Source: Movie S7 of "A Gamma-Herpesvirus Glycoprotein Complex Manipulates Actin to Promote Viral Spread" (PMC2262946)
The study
The authors ask how two viral proteins previously implicated in cell-to-cell spread, gp48 (encoded by ORF27) and ORF58, act in infected cells. They compare viruses with and without gp48, and image fixed and living cells.

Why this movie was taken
It shows cells infected with virus that has intact gp48; a companion movie shows gp48-deficient virus. NIH-3T3 mouse fibroblasts were infected at a low dose (0.3 p.f.u./cell) for 16 h, so infected and uninfected cells lie side by side. The virus carries eGFP-tagged ORF58, a viral membrane protein, so green marks infected cells and where ORF58 is. Top panel: eGFP fluorescence (confocal). Bottom panel: transmitted-light view of the same field (probably phase contrast, as stated for another movie in the set), showing all cells. An infected cell is at the centre. One image every 20 s for 10 min; the clock is printed at lower right of each panel. Scale bar 20 µm.

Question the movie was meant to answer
How do the shape and surface of an infected cell behave over 10 min, and how does it relate to neighbouring cells?

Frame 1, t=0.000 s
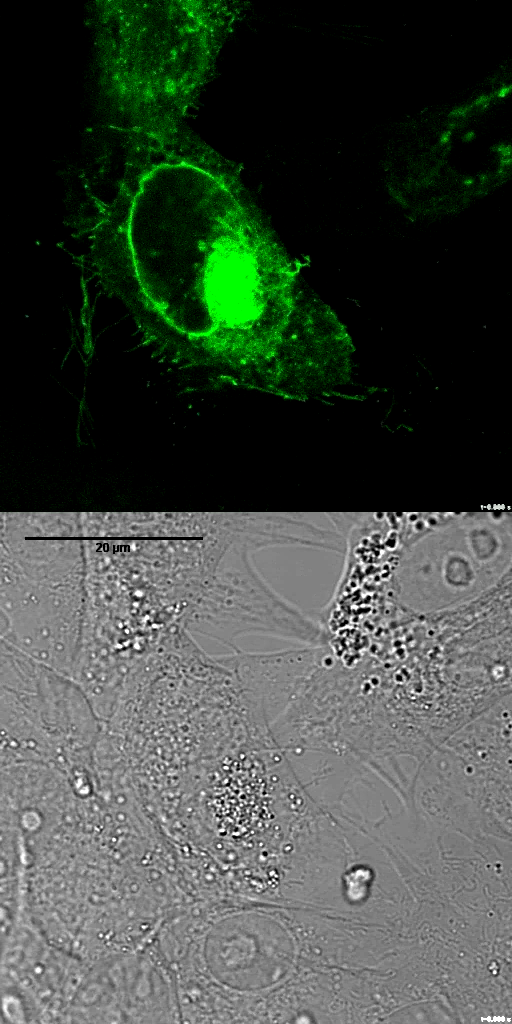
The central NIH-3T3 fibroblast is already well into making viral membrane protein, and its surface carries many thin protrusions. Because ORF58 spans membranes, its eGFP tag traces the membranes it passes through: it outlines the nuclear envelope, spreads through a reticular cytoplasm that is probably ER, and leaves the nuclear interior dark. It is densest in a saturated mass beside the nucleus, coinciding with packed granules in transmitted light. This is probably Golgi-related or a site of virion assembly, though no organelle marker confirms that.

Some ORF58 has reached the cell margin, where short, finger-like projections bristle from the edge and longer, branched strands extend several micrometres beyond it. Fibroblasts normally build such projections with actin, and retraction fibres can look similar, so motion must distinguish active extension from passive tethers. A long labelled strand beside the cell is linked to it by a very fine ORF58-bearing thread from its lower part and approached by prongs at its upper end, so it is probably part of this cell's membrane.

Two other labelled cells lie nearby. The upper one already sends faint ORF58 lines along a bridge of cell material to a granule-filled fibroblast without obvious ORF58, where they overlap its edge. Small ORF58 spots also lie over the unlabelled neighbour below the central cell; they could be virions or membrane fragments. With gp48 intact, the experiment asks whether this surface remodels and repeatedly contacts such cells; one frame cannot show that, or any virus transfer.

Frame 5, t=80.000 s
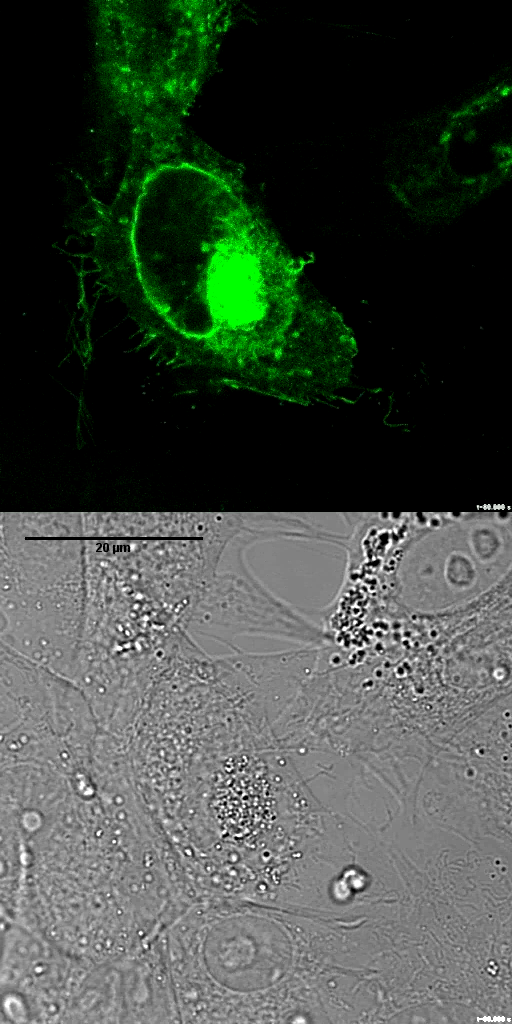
The infected cell is remodelling its edge while its body almost holds still. In 80 s the nucleus and the saturated ORF58 mass shift by only about 0.3 µm and the outline barely changes, so the cell is not rounding up or migrating appreciably. Along the margin beside the long strand, thin ORF58-bearing projections lengthen, curl and splay, reaching roughly 0.5–1.5 µm farther out. Some now cross the strand's upper end, while the fine thread to its lower part stays in place. That leaves the strand linked to the cell at two levels, although a crossing and a membrane continuity look the same in one plane. The curled tuft on the opposite side bends into new shapes while its base stays put.

Outward growth argues against all of these being passive retraction fibres. Actin polymerisation, as in filopodia, is the likely driver, though actin is unlabelled. A thin strand near the top of the cell disappears within the first 20 s, having either retracted or left the confocal plane. The short fingers along the lower edge mostly persist, so activity is local. The moving projections lie where transmitted light shows unlabelled neighbours, but no transfer of ORF58 into them is visible.

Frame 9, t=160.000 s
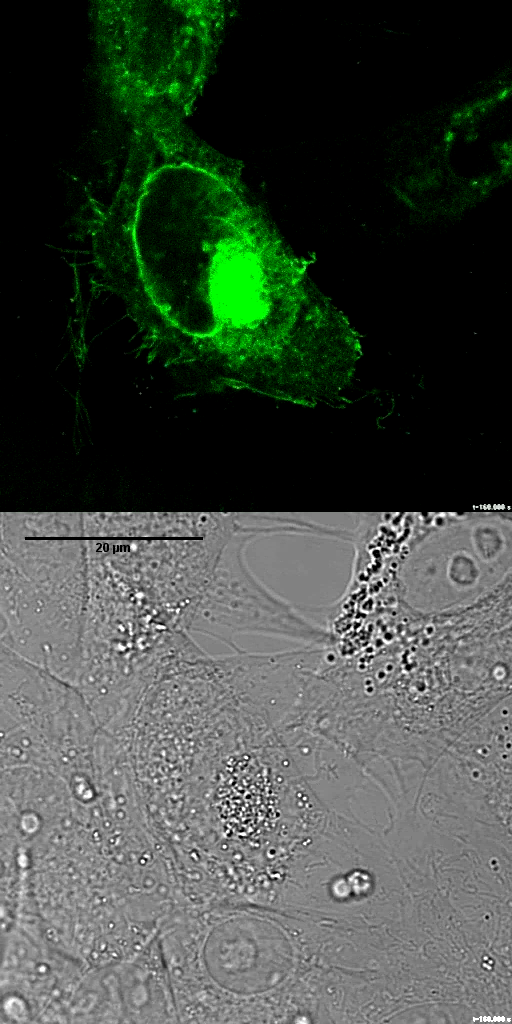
The infected cell keeps reworking its fine projections, now by bending, shifting and shortening as well as by extending. The long ORF58-bearing strand straightens and moves 0.6–1 µm away from the cell, with cell-margin prongs still crossing its top. The faint thread joining its lower part to the cell persists throughout and follows the strand. A line that stays attached at both ends while one end moves behaves like a tether, although membrane continuity is not proven. At the opposite end, the wavy tail beyond the margin draws into a more compact loop, and the lobe beside it pushes out slightly, by about 0.6 µm. The curled tuft and lower-edge fingers stay rooted, suggesting that actin turnover or pulling by neighbours acts locally.

Inside that lobe, an ORF58-rich patch near the lower edge fades by about 120 s while other spots come and go nearer the cell body. They may be moving carriers, though slight focal drift could also hide or reveal them. The nuclear envelope and dense mass keep their form, and no neighbour visibly gains ORF58.

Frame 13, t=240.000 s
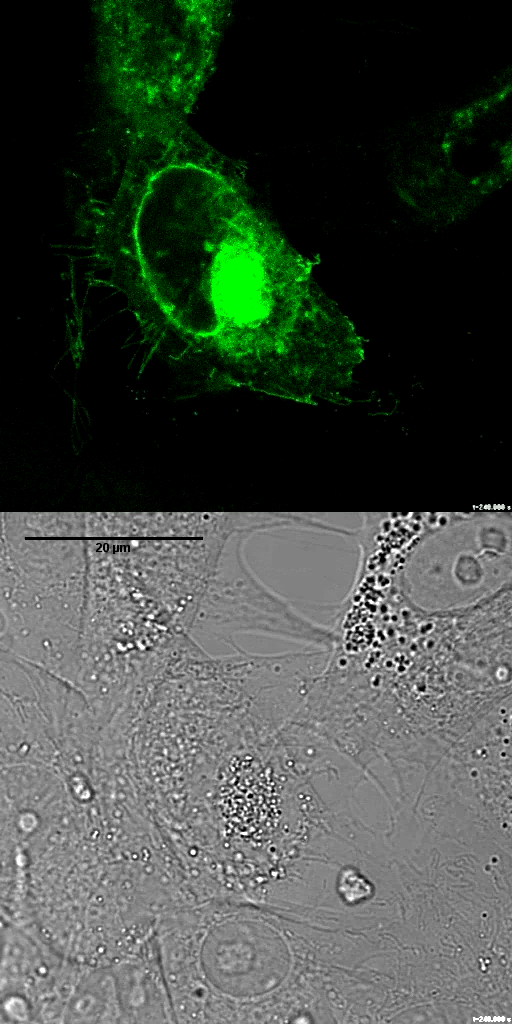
The infected cell now makes its clearest protrusive move so far. Fingers below the nucleus, until now short and rooted, grow into straight spikes. The longest tip advances about 2 µm between 200 and 220 s while its base stays in place. That speed, roughly 0.1 µm/s, is within the range reported for actin-driven filopodia elongating in another cell line (PMC10790087), with ORF58 presumably carried along in the membrane. A long horizontal projection strengthens beside the strand's upper end, and a straight prong reaches toward the strand lower down, where the fine thread still joins it to the margin.

At the opposite end, the looped tail uncoils into a flatter, hooked line just beyond the lobe, so it is flexible and probably tethered or dragged as well as self-propelled.

Larger ORF58 spots become scarce inside the lobe, and the cytoplasm there ends up more net-like. This could be carrier traffic and ER rearrangement, or a small change in focus. The nucleus and dense mass keep their form but have crept about 0.8 µm away from the strand since the start. The granule-filled neighbour is moving too: its edge draws back about 1 µm in this interval. Unlabelled neighbours show no clear ORF58 uptake.

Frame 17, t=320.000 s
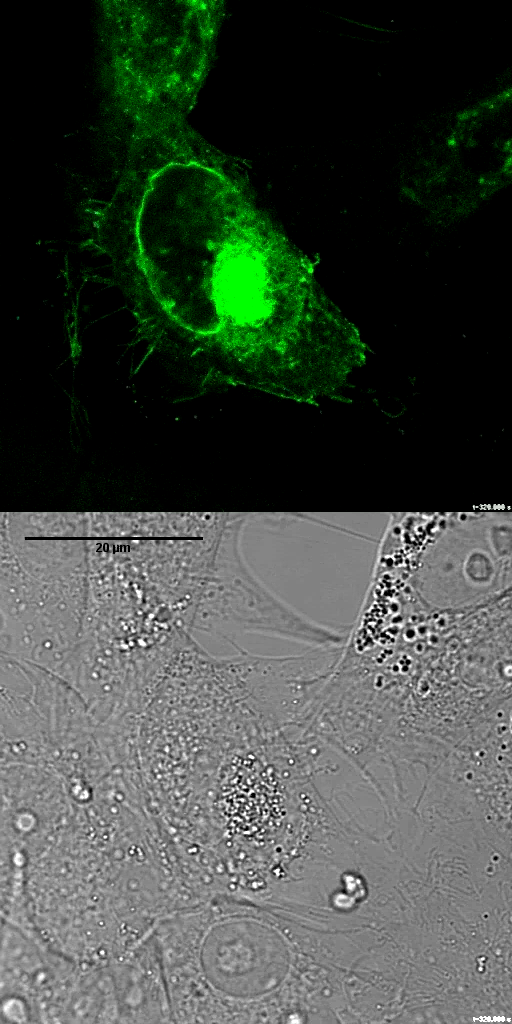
The infected cell continues to rework its surface. Near the side strand, the long horizontal projection seen at 240 s fades to a faint trace, leaving shorter prongs that splay at the margin, while the spikes below the nucleus regroup but largely keep their reach. Along the bottom edge, a straight ORF58-bearing spike now points outward where there had been a short, bent finger. Growth and loss side by side suggest locally controlled actin turnover. The tail beyond the lobe curls from a hooked line into an open loop and dims, again showing its flexibility.

The granule-filled fibroblast, without obvious ORF58 of its own, withdraws its edge by another 1.5 µm or so, widening the cell-free gap. The broader bridge of cell material that ran along the top of this gap thins and clears. By about 300 s it is reduced to a thin fibre crossing the gap in transmitted light, with bright ORF58 along its far half and a second, fainter ORF58 line beside it. Both lines end close to the retreating edge. They are probably tethers drawn out of an existing contact as the neighbour leaves, since faint ORF58 lines lay along the bridge from the start. Their source is not yet clear and no ORF58 transfer is visible.

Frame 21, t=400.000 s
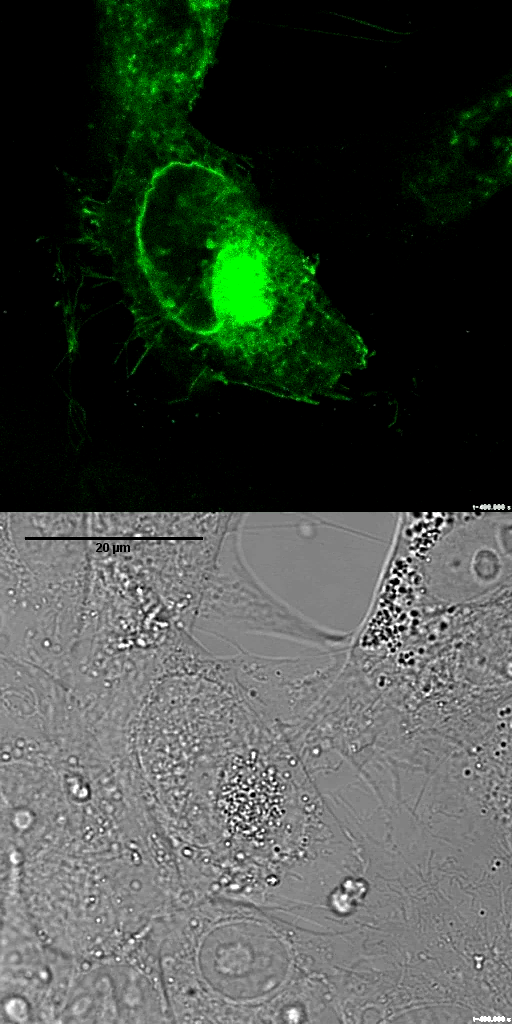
The infected cell extends one new spike quickly while its other outer strands rearrange. Between about 340 and 380 s the spike on the bottom edge advances roughly 2 µm until it meets a faint ORF58 segment that already lay beyond the edge. This again fits actin-driven growth, perhaps along an older tether. The spikes below the nucleus barely advance, by about 0.3 µm, so growth is local. From about 360 s, the upper part of the side strand bends inward and seems to meet a straight ORF58-bearing prong from the cell margin. With the fine lower thread still present, this strengthens the case that the strand is a process or tether of this cell, although a crossing in the same plane could look alike. The lobe has pushed out about 2 µm from its starting edge, and its tail opens from a loop into a hooked line.

The granule-filled neighbour draws its edge back by roughly another half micrometre. Across the gap, ORF58 now shows as two fine lines. The lower one runs from the margin of the upper infected cell, its likely source, to within about a micrometre of the retreating edge. This favours membrane tethers being stretched as cells separate, one known way for long membrane tubes to form (PMC6627088), though better focus may have revealed them. The neighbour shows no clear ORF58 of its own, so contact is likely but transfer is not seen.

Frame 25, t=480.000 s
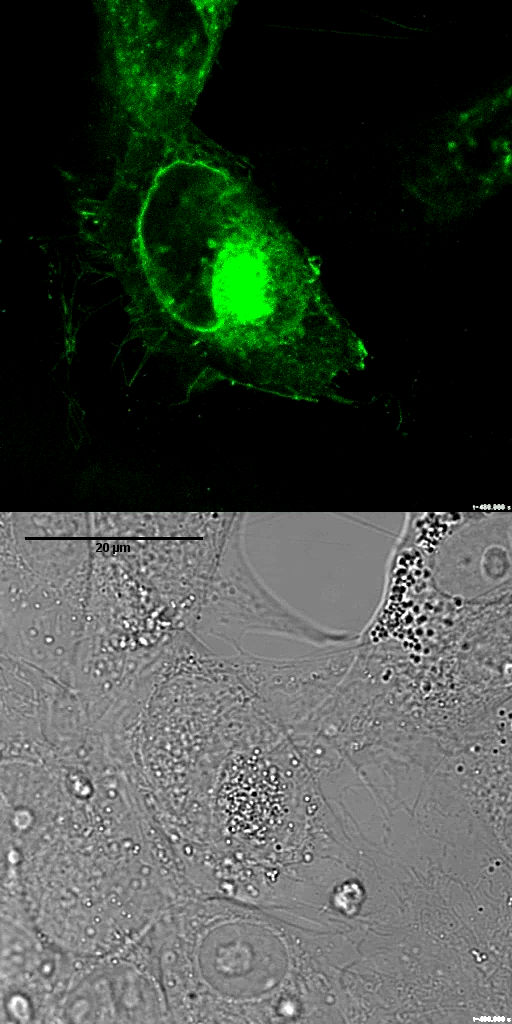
The infected cell slowly separates from the structures beside it while a few surface processes turn over. The side strand still has branches reaching the margin prongs, and one prong looks forked around 440 s. This lasting near-contact fits a branched process or tether better than a chance crossing, though continuity is still unproven. The longest spike below the nucleus reaches about 1 µm farther out. ORF58 spots over the neighbour just beyond its tip shift in nearly the same direction, and the cell body creeps the other way. This spike may therefore be lengthening partly because its tip is held by a neighbour, rather than by growth alone.

The lobe changes shape: its tip stays out while its lower corner withdraws by almost 1 µm, leaving a scalloped, spiky edge. Along the opposite edge of the lobe, ORF58 forms a continuous cord from near the curled tuft toward the tip, clear around 420–440 s, then looks beaded by 480 s. This may be a membrane fold or a projection lying along the margin. The tail beyond the lobe keeps its length.

The granule-filled neighbour withdraws another 1 µm or so, and the ORF58-bearing lines follow it. The lower one stays continuous from the upper infected cell to the moving edge, and the other runs about 2 µm past the edge, over or under the neighbour. That supports stretched tethers still attached there, although one plane cannot prove attachment and this neighbour shows no clear ORF58 of its own.

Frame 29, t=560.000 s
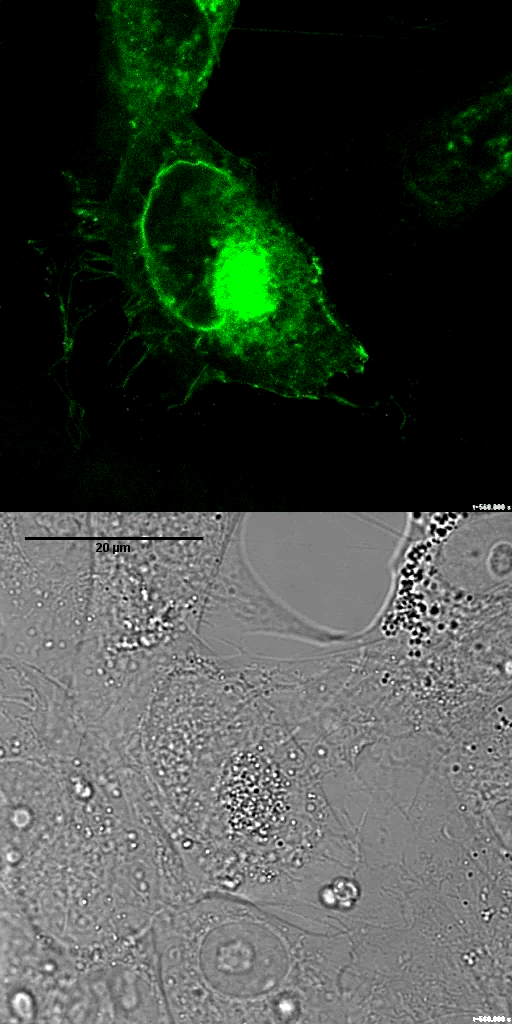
The infected cell gains a fresh set of fingers beside its nucleus. Where there had been a small looped projection and scattered prongs, several straight, roughly parallel ORF58-bearing fingers now stand off the margin toward the side strand. This fits renewed local actin assembly, though actin is unlabelled and the slow creep of the cell body away from the strand, now about 1.4 µm in total, may also expose them. The spikes below the nucleus and on the bottom edge reach less than 1 µm farther. The cord along the lobe re-forms, so its beaded look was probably a passing change in shape or focus. The lobe's lower corner withdraws about another micrometre, so the lobe is becoming narrower and more pointed.

Across the gap, the lower ORF58-bearing line still runs from the margin of the upper infected cell to the granule-filled neighbour, strongest around 520 s and brightest near its source at 560 s. The neighbour's edge retreats by about another micrometre, and the far end of the line keeps close to that edge for most of the interval. A stretched tether or long protrusion is therefore plausible. The second ORF58 segment now lies mostly beyond the rim, across the neighbour's margin. Overlap is clear, but neither membrane attachment nor ORF58 uptake is resolved.

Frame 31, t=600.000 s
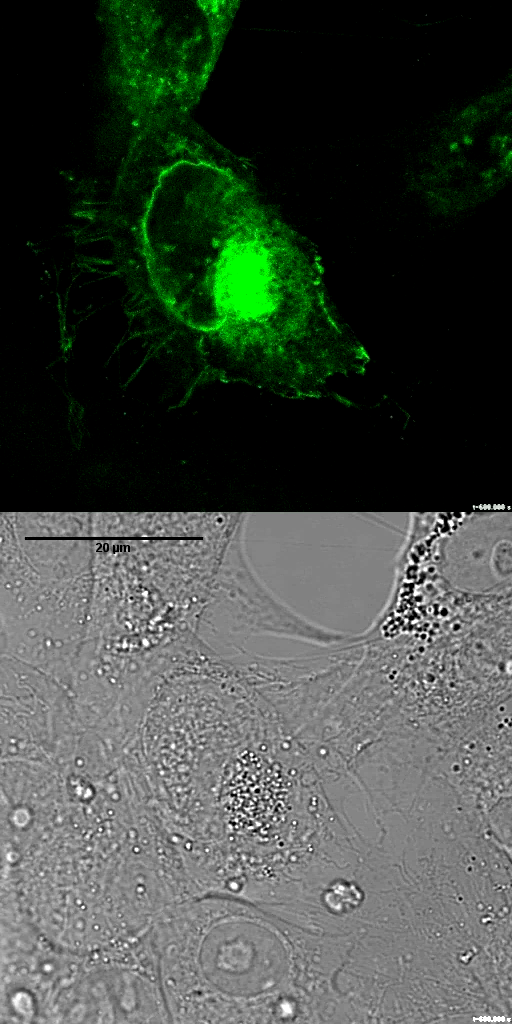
The infected cell ends the recording with its surface still changing and its body slowly drawing away from the side strand. Below the nucleus, ORF58-bearing spikes look longer and nearly parallel at 580 and 600 s, but their tips stay within about 0.2 µm. The added length is at the cell-body end. Retraction-fibre-like exposure as the body withdraws, or a change in focus over the thin margin, explains this better than new assembly at the tips. The fingers beside the nucleus regroup and mostly persist. The nuclear envelope and dense ORF58 mass keep their form but end about 1.5 µm from where they began.

The lower fibre from the upper infected cell dims but can still be followed across most of the gap at 600 s. A short ORF58 segment remains across the margin of the granule-filled neighbour. The fibre may have thinned or shifted partly out of the confocal plane, but there is no sign that it has snapped.

Across the ten minutes, this gp48-intact cell repeatedly extends, bends and trails thin membrane processes among neighbours. That could bring viral membrane protein close to uninfected cells, but no virion or ORF58 transfer is visible, and gp48's contribution requires the companion movie.

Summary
The infected fibroblast makes ORF58-eGFP, which marks the nuclear envelope, a probable ER network, a dense mass beside the nucleus and thin surface processes. Those processes change within tens of seconds while the nucleus keeps its form. They splay and lengthen by 80 s, a spike below the nucleus shoots out about 2 µm near 200–220 s, and a bottom-edge spike advances about 2 µm at 340–380 s. Others bend, fade or persist, and parallel fingers appear beside the nucleus by 560–600 s. Actin probably drives the fast extensions, though it is unlabelled.

The nucleus and dense mass creep about 1.5 µm away from the side strand. The lobe pushes out about 2 µm by 360–400 s, then narrows as its lower corner withdraws roughly 3 µm. The strand moves about 2 µm the other way, as do ORF58 spots near the longest spike's tip. Much of that spike's later length is therefore probably tether or retraction fibre exposed by separation. The granule-filled neighbour withdraws about 6 µm, steadily from the start. ORF58-bearing lines from the upper infected cell reach its edge, stretch as it leaves, and are still traceable, though dimmer, at 600 s.

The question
The movie answers this partly. It clearly shows that the infected cell's surface is dynamic while its body creeps only slightly and its lobe reshapes: compare 0, 240, 380 and 560–600 s. Processes extend, bend, branch and fade, mainly near the side strand, below the nucleus and along the bottom edge. They lie over neighbouring fibroblasts without obvious ORF58. The best evidence of lasting contact comes from the upper infected cell, whose ORF58 lines end at, or run a few micrometres past, the retreating neighbour's edge. A single confocal plane cannot prove attachment. Small ORF58 spots lie over an unlabelled neighbour from the first frame without clearly increasing, and no ORF58 or virion transfer is seen. In the companion gp48-deficient movie, ORF58 fills the cell bodies and few labelled strands leave their smoother margins. That is one field at another magnification, with differently arranged cells, so it agrees with a role for gp48 but does not establish it.

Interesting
First, the densest ORF58 coincides with a cluster of packed granules throughout, and both move together. This could be a Golgi-derived assembly site or an accumulation of overexpressed protein. The overlap is clear, but its identity is uncertain. Golgi, endosome and capsid markers, followed by correlative electron microscopy, would tell.

Second, the side strand moves opposite to the cell body while a fine thread links it to the cell until at least 400–480 s, and its branches meet the cell's prongs. It may be a process stuck to a neighbour and pulled by it. I am confident of the movement and the thread, less so of membrane continuity. Three-dimensional imaging with a membrane dye and photobleaching of the strand could test it.

Third, the gap-crossing lines begin within a broader bridge of cell material and thin to fibres as the granule-filled neighbour retreats. Elsewhere, cells in contact can draw out nanotubes as they move apart (PMC6627088). Confidence is moderate: the lines follow the moving edge for minutes, but focus affects their brightness. Labelled neighbours, actin inhibition and uninfected controls would help.

